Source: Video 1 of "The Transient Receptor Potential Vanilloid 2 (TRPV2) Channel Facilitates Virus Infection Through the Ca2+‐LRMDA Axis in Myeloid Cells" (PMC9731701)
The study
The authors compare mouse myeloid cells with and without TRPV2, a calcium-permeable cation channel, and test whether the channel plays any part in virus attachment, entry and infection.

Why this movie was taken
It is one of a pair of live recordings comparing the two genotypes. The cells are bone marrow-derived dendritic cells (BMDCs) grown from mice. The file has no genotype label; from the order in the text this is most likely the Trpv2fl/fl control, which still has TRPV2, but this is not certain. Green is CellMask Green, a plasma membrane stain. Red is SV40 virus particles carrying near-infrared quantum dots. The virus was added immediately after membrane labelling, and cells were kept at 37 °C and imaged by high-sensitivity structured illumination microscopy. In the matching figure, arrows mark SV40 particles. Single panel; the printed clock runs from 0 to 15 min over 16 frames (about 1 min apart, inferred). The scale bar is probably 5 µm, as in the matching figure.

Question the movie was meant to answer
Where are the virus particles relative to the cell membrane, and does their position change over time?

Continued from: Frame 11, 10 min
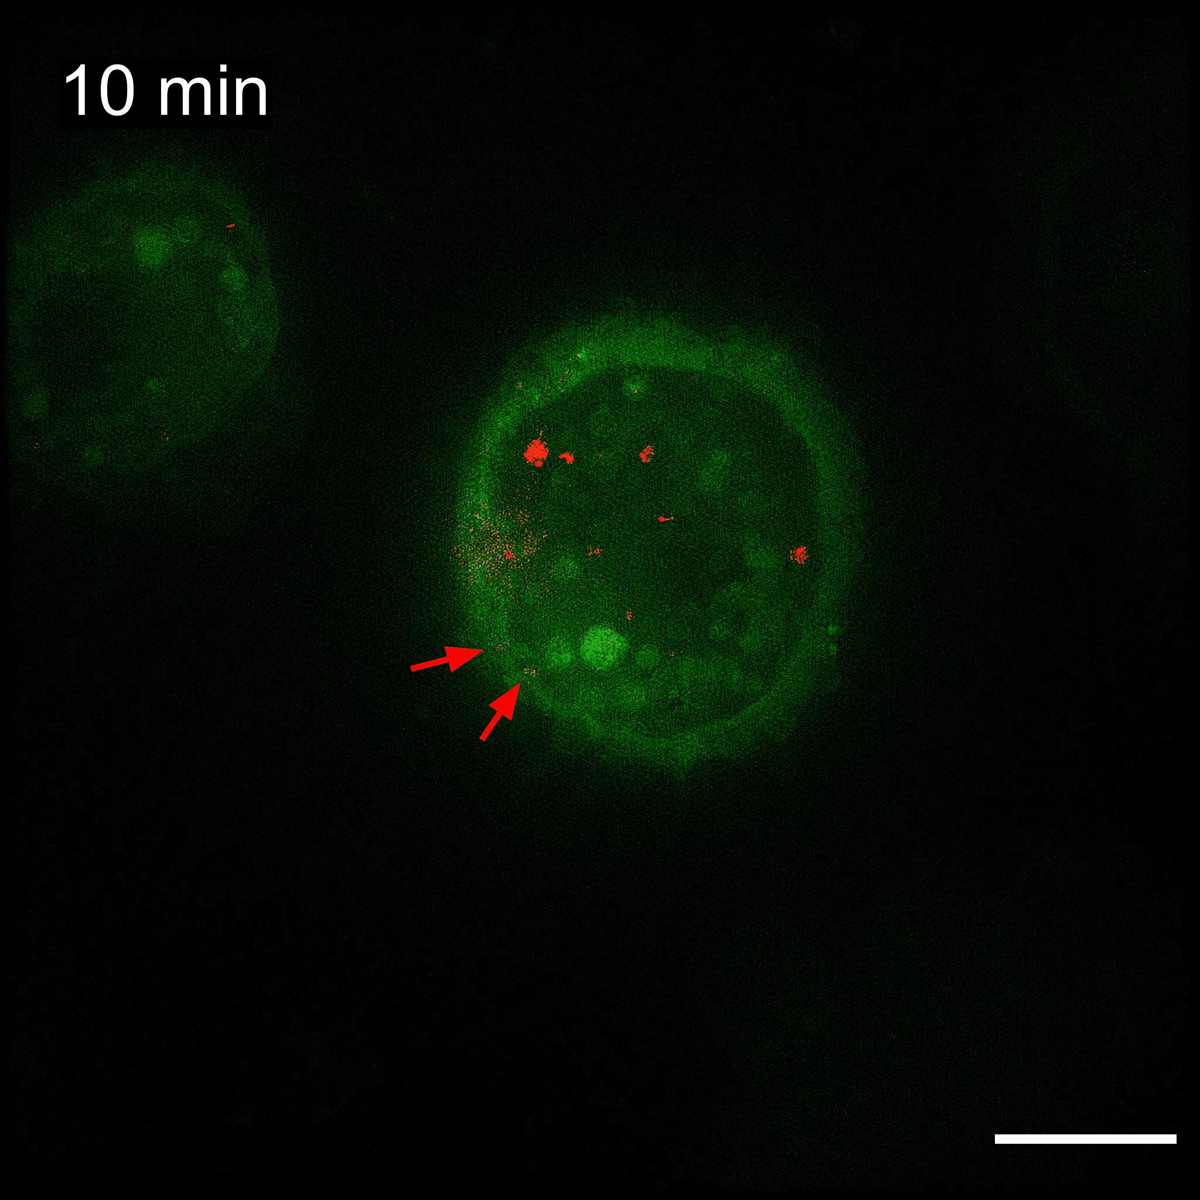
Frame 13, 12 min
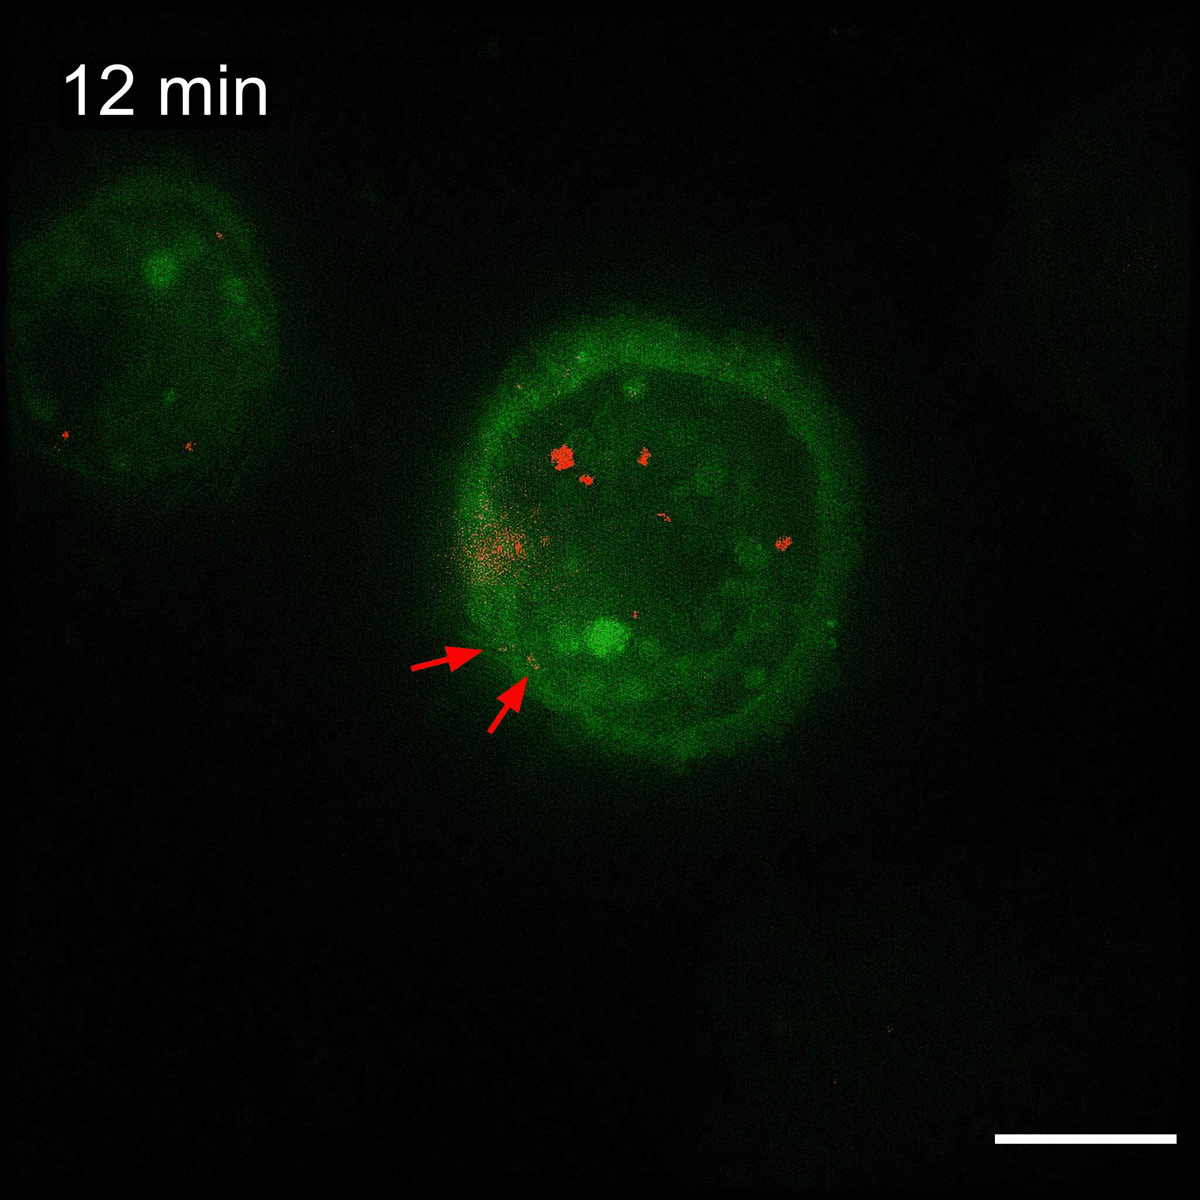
The dendritic cell is moving virus deeper inside, while both marked SV40 particles remain in its border region. The largest cluster moves about 0.75 µm toward the cell interior, mostly after 11 min, and its smaller companion travels with it at a nearly constant spacing. That fits two linked compartments, or two carried in the same stretch of cytoplasm. The cluster by the opposite border, which had been shuttling along the membrane, now moves about 0.5 µm away from it, while the CellMask-positive body beside it shifts far less. The outline barely moves and two clusters between them stay nearly still, so this is not whole-cell drift. Endosome transport is plausible, though movement on an upper or lower membrane remains possible.

The lower marked signal shows as two specks and shifts about 0.3 µm inward, as does the nearby bright CellMask-positive body. It now lies about 1.1 µm inside the cell edge, roughly twice its depth at 1-4 min. This is what uptake would give, but the rim has also broadened and blurred, so the particle cannot be placed inside or outside with confidence. The upper particle is faint, nearly still and shallower, in the outer part of the rim.

The diffuse patch strengthens. The spot proposed earlier as an inward-moving endosome, still since about 9 min, fades, so its one step is not followed by sustained transport.

The neighbour's faint lamella spreads wider, so part of the cell is extending again.

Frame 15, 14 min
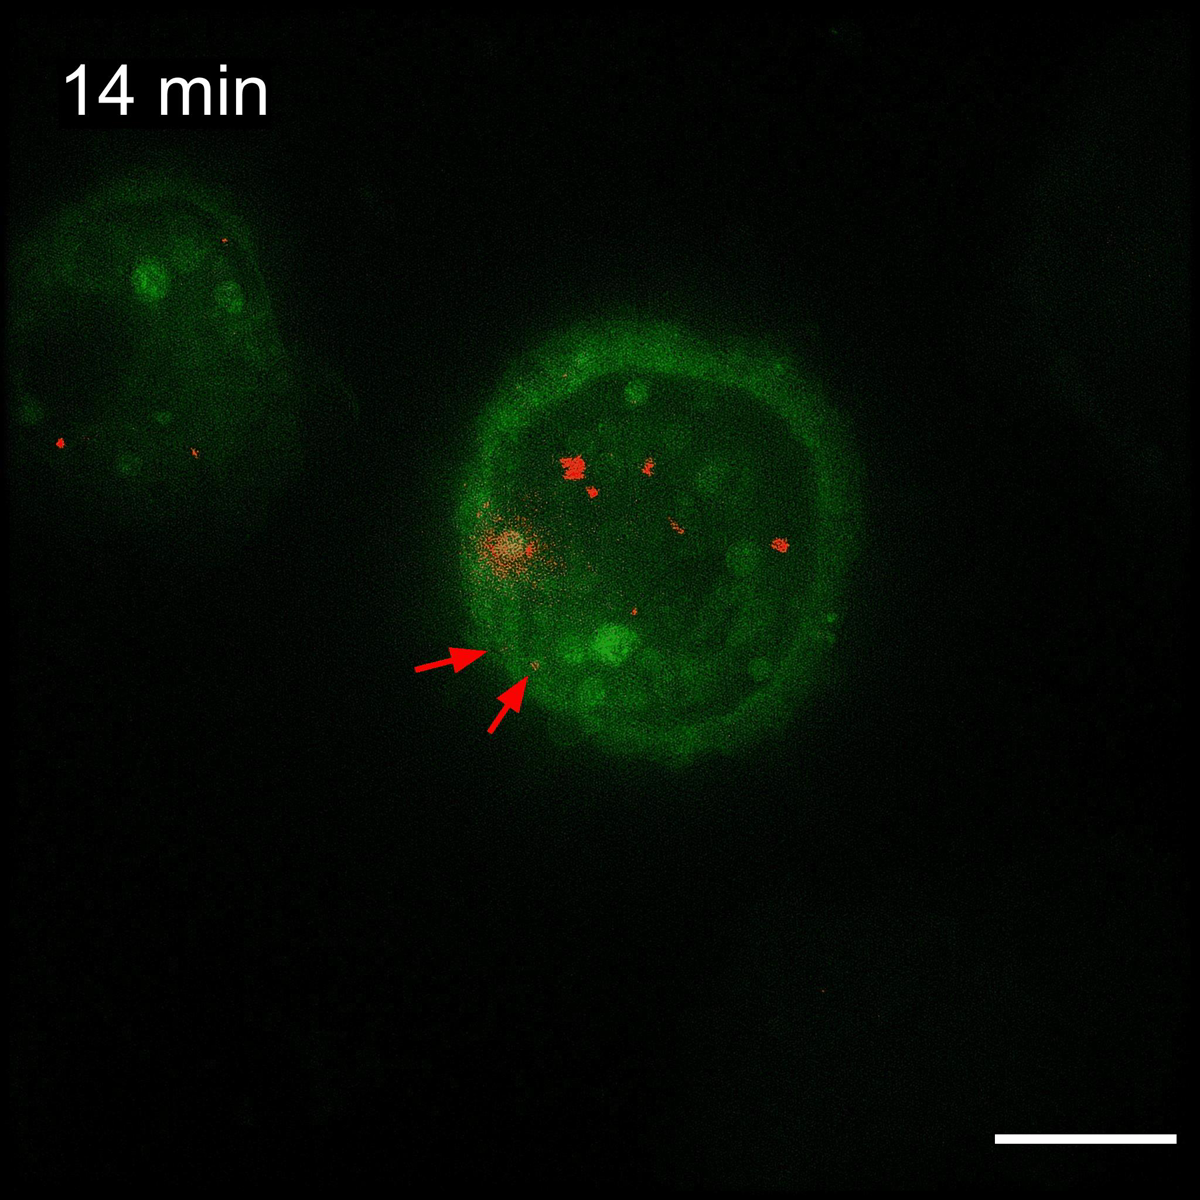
The dendritic cell's contents shift together while both marked sites stay at its border. The largest virus cluster moves about 0.5 µm inward by 13 min, then stops; its companion follows more slowly, so their spacing narrows and partly recovers, which weakens the idea of a rigid link. Two neighbouring clusters and the bright CellMask-positive body also move about 0.2-0.5 µm in roughly the same direction. The outline stays put, so cytoplasmic flow or slight rotation inside the cell now explains much of this movement as well as selective endosome transport does.

A rounded CellMask-positive body resolves within the diffuse virus patch, with virus signal around it at 13 min and across it by 14 min. Virus in or on an internalised vacuole is plausible, but the patch is blurred, so signal from another depth could simply overlap it.

At the border, the two specks at the lower site merge into one compact SV40 spot that holds its depth, about 1 µm inside the cell edge, so it has stopped moving inward. The upper fades almost completely without an inward track.

The neighbour's lamella becomes clearer, with a thin membrane arc at its leading edge by 14 min, probably a ruffle.

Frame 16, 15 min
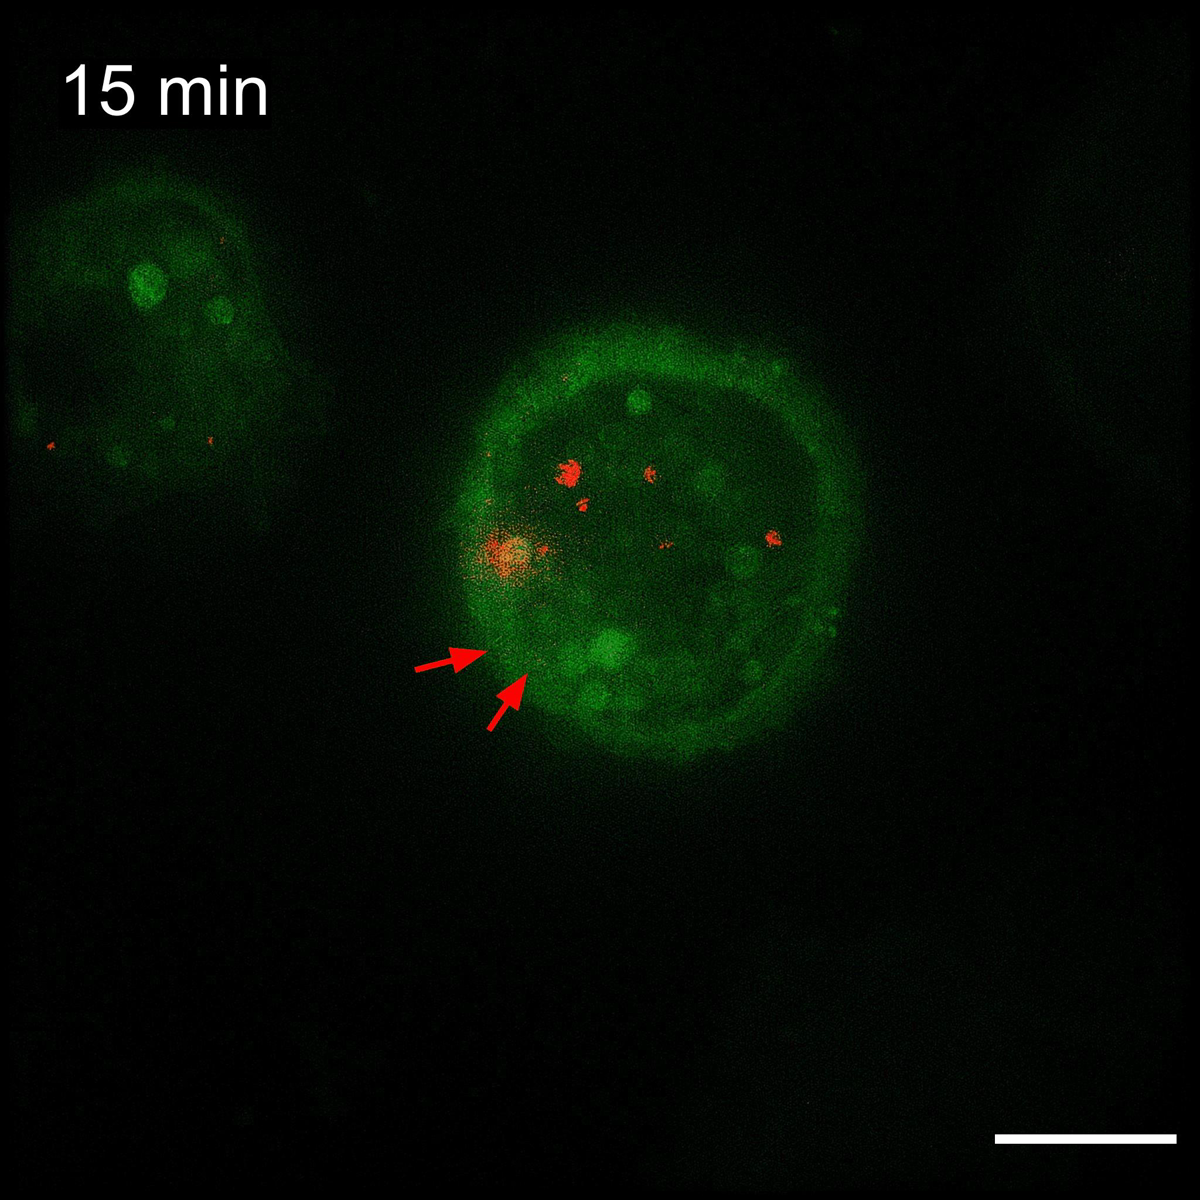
By 15 min the dendritic cell shows no distinct virus at either marked site. The lower SV40 spot, compact at 14 min, breaks into faint specks in place, and the upper is almost invisible; neither leaves a track deeper into the cell from there. Detachment, uptake, focus change or blinking could each explain this, so the earlier "stable attachment" of the upper particle holds only while it was visible.

Inside, virus now moves unevenly. The largest cluster shifts about 0.2 µm and its companion about 0.45 µm, while an elongated central spot moves about 0.6 µm and the cluster by the opposite border goes partly the other way. Shared flow or rotation alone no longer suffices, so local endosome movement probably contributes. The CellMask-positive body in the diffuse virus patch shifts by about 0.25 µm and the patch by about 0.1 µm, which only weakly supports virus in or on a vacuole.

The neighbour's thin arc draws back about 0.6 µm, leaving a shorter veil, as a ruffle or lamella folding back would. Over 15 min, virus persists within the outline and was held at the border for most of that time. The lower site gives the best hint of entry, but no crossing is resolved.

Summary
The dendritic cell carries SV40 at its membrane and within its outline, while its cortex and interior keep rearranging. In other cells, SV40 binds GM1, deforms the membrane beneath it and enters endosomes (PMC6832212); this movie does not resolve those steps. At 0 min one marked particle lies at the border, with larger clusters and a diffuse patch already inside the outline. The upper particle rides inward by about 0.8 µm with the receding membrane, staying in the outer part of the rim, dims from 9 min and is almost gone by 14 min. The lower appears on the outer face by 2 min, nearly vanishes at 4 min, returns at 9 min and lies about 1 µm inside the cell edge at 10-14 min, roughly twice its first depth, before breaking into faint specks at 15 min. A nearby CellMask-positive body moves with it from 9 min, so it may be travelling with the cytoplasm. One deeper cluster shuttles to and fro along the opposite border up to 8 min and moves away from it at 11-12 min; others move inward at 11-13 min, partly together and then unevenly by 15 min. This probably combines cytoplasmic flow with endosome movement. The neighbouring cell extends a lamella by 3 min, retracts it by 8-9 min and extends another from 10 min.

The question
Partly answered. Virus lies both at the membrane and within its outline, already at 0 min, and positions change modestly. The upper site shows attachment without crossing, clearest at 0-8 min. The lower site is the best candidate for entry, because it deepens relative to the cell edge by about 0.4-0.5 µm between 4 and 11 min. However, its signal is lost at 5-8 min and the sharp inner contour there blurs into a broad rim, so a second particle or a changed focal level remains possible. Clusters shift by roughly 0.5-1 µm, but one optical section cannot prove they are internal. In the companion recording, also without a genotype label in the file, a marked virus group stays outside the main membrane contour, around a small bleb, for 30 min. That contrast fits a difference in entry between genotypes, but two single cells cannot show what TRPV2 does.

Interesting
First, the fringe of spikes at 0 min fades toward a smoother edge by 8-15 min, and the outlined area shrinks by about a fifth. The cell may be withdrawing protrusions and rounding in response to virus, dye or light. Confidence is low to moderate because focus may change; image an actin reporter in z-stacks, with and without virus.

Second, most CellMask-positive bodies lack evident SV40, and most virus clusters lack a visible CellMask rim. One cluster stays 0.7-1.6 µm from the centre of the same CellMask-positive body for 15 min without merging. Virus and bulk membrane may enter separate compartments, or the clusters may sit on the surface. The separation is fairly clear, its cause uncertain; combine endosome markers with surface-accessible antibody against SV40.

Third, a rounded CellMask-positive body sharpens within the diffuse virus patch at 13-15 min, with virus signal around and then across it. This could be virus gathering in or on a vacuole. Confidence is low, since signals from different depths may overlap; fast three-dimensional imaging with a fluid-phase tracer and macropinocytosis inhibitors would test it.

